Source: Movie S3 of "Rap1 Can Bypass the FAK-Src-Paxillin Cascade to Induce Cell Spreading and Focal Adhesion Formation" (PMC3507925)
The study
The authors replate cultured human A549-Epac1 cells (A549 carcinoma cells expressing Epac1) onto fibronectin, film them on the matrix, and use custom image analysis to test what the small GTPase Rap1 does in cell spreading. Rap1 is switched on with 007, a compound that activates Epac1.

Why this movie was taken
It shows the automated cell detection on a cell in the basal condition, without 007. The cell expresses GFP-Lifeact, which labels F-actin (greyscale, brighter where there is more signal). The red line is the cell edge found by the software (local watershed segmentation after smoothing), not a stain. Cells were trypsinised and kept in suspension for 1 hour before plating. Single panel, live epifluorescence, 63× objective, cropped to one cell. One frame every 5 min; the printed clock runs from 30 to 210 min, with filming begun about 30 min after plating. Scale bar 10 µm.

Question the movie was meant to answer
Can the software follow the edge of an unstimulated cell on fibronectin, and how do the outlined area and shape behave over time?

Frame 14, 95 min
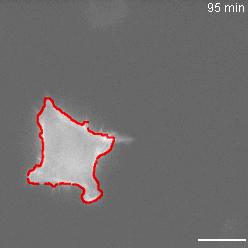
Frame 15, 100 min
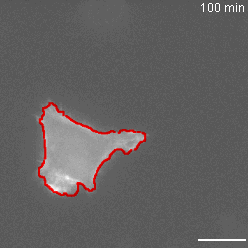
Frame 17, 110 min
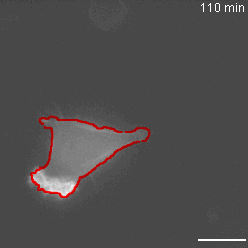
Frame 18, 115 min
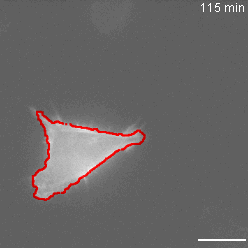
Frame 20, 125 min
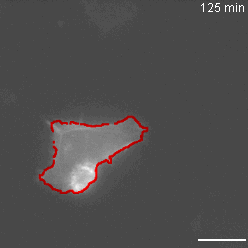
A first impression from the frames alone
The arm regrows to nearly the same endpoint after complete withdrawal. The arm grows out to about the same place several times (about 100-125, 145-150 and 185-190 min). By eye its tips stop within roughly 2 µm of one another. This includes the regrowth after 165 min, when that end had withdrawn about 7 µm and the cell had become compact. The notes treat each advance as a separate unstable protrusion. A repeated endpoint instead suggests spatial memory. Possible sources are membrane or integrin remnants left on the fibronectin, a surviving retraction fibre, a local matrix patch or barrier, or a fixed maximum arm length set by tension. A fibre seen beyond this flank at 170 min reaches about where the arm tip lies at 180 min, which fits a physical trace, but it does not show one persisting throughout.

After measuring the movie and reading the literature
Cell arm regrows once near its earlier endpoint
In one cell, a long arm that had been fully pulled in grew back once to within about 1 to 2.5 micrometres of its old tip, but the only other full regrowth of that arm missed by 5 micrometres, and a match this good is expected by chance in roughly a quarter of trials.

The deciding tests, registration to beads, a label for remnants at the endpoint, and ablation, cannot be run on this movie. The best available chance test does not support memory: a match as close as the one seen arises in 22-30% of random trials. What is seen is narrower than first reported: in one cell, 1 of 2 full regrowths of a long arm came back near its earlier tip.

Along a fixed line the arm reached 12.5 µm at 80 min, fell to 6.2 µm at 90 min, and stood at 15.7-17.5 µm during 100-125 min. It dipped only partly at 135 min, returned to 15-16 µm at 145-150 min, collapsed to about 7 µm at 165-175 min as the whole cell compacted, and reached 15.7-16.6 µm at 185-190 min. From 100 to 160 min this is one arm with dips; actin shows beyond the outline in the deepest. The regrowth after 90 min missed the 80-min endpoint by 5.2 µm. The regrowth after 175 min put the mean tip 0.9 µm from that of 100-125 min, though the extreme tips differ by 2.5 µm and the 145-150 min tip lies about 3 µm from both.

Taken alone, the matched arm looks unusual: random turning does as well in 3-4% of angles. Allowing for its choice from four late arms removes that. Deep withdrawals across all directions of this cell show no excess of same-place returns, 50% against 52%. Shallower dips do, 83% against 52%, but their rays and frames are not independent. In the other movies, matched and unmatched events are mixed, few and threshold-dependent.

Two measurements favour a substrate mark. The late tip agrees with the earlier one in lab coordinates to 0.9 µm but relative to the body only to 3.1 µm, and the arm shortened while its tip stayed. This argues against a fixed arm length. But no fibre or remnant is visible at the endpoint during collapse, and the 170-min fibre ends well short. Glow and coarse grey levels could hide one, and drift of 1-2 µm is possible.

The paper reports continuing protrusion and retraction as averages and appears to use this arm to illustrate shape variance; its PP2 figure adds nothing on tips. Return to old footprints is known in migrating MDCK cells and after division. By inference, ordinary edge cycling in an angular cell with semi-persistent corners is most likely. Short-lived substrate memory remains possible and rests on one event.

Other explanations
1. Substrate memory (surviving retraction fibre, adhesion or membrane remnant, deposited matrix). About 20%, mechanism untested. For: lab-frame match 0.9 µm vs 3.1 µm in the body frame, and the arm shortened from 13.5-15.7 µm to 11.9-12.3 µm from the centroid while its tip stayed put; a faint fibre at 170 min points roughly to the 180-min tip. Against: nothing visible at the endpoint near (145,130) at 165-175 min; the 160-min fibre ends about 4-5 µm away; one of two regrowths missed. The coarse grey scale (about 66 levels) and glow could hide remnants, so absence is weak evidence.

2. Fixed maximum arm length set by tension or cell size. About 10%. For: reach repeatedly tops out at 15-17.5 µm. Against: length from the body varies 12-17 µm and shortens; direction is unexplained.

3. Local matrix patch or barrier. About 5%. For: would fix a lab position. Against: no object seen ahead, and the tip reached (155,133) at 105 min, beyond later stops. Matrix unlabelled.

4. Stage drift or outline error. Could blur or tighten the match by 1-2 µm; cannot create 7-9 µm withdrawal and regrowth.

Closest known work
PMC8257581 (opened), nearest: single MDCK cells on fibronectin tracks leave long-lived footprints with deposited fibronectin and laminin, and reverse at the footprint edge while slowly extending it. Same: return over visited ground and stopping near its border. Differs: whole-cell migration over hours to days, tested with conditioned substrates; here one arm, one return, no substrate label.

PMC7614879 (opened): MCF10A daughter cells respread along retraction fibres into the mother's footprint; Ras-V12 severs that memory. Same: compaction, then re-occupation of part of an earlier outline. Differs: mitosis, many cells, quantified.

PMC3914813 (abstract only): lamellipodia repeatedly appear and retract in all directions; the ordinary alternative.

PMC10165398 (abstract only): interphase rounding on partial loss of adhesion with retraction fibres; resembles the 165-min compaction.

Left as new: only a single non-dividing carcinoma cell's arm returning once, not shown to exceed chance.

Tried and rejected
- First outline fill failed on broken red lines; replaced by progressive closing.
- Dim neighbour cell as drift marker: too faint and itself changing.
- High-pass search for a fibre at the endpoint: none at the site, though the filter shows the 160-min and short 170-min fibres.
- First multi-movie script crashed on a greyscale movie after the main-movie result; rerun, then neighbouring rays merged into independent events.
- Single-arm rotation test (3-4%) superseded by one that allows for choosing the best of four arms (22-30%).
- Fixed arm length as the main cause: length shortens as the body moves.
- No pooled statistic from other movies: too few tracked cells and threshold-dependent.

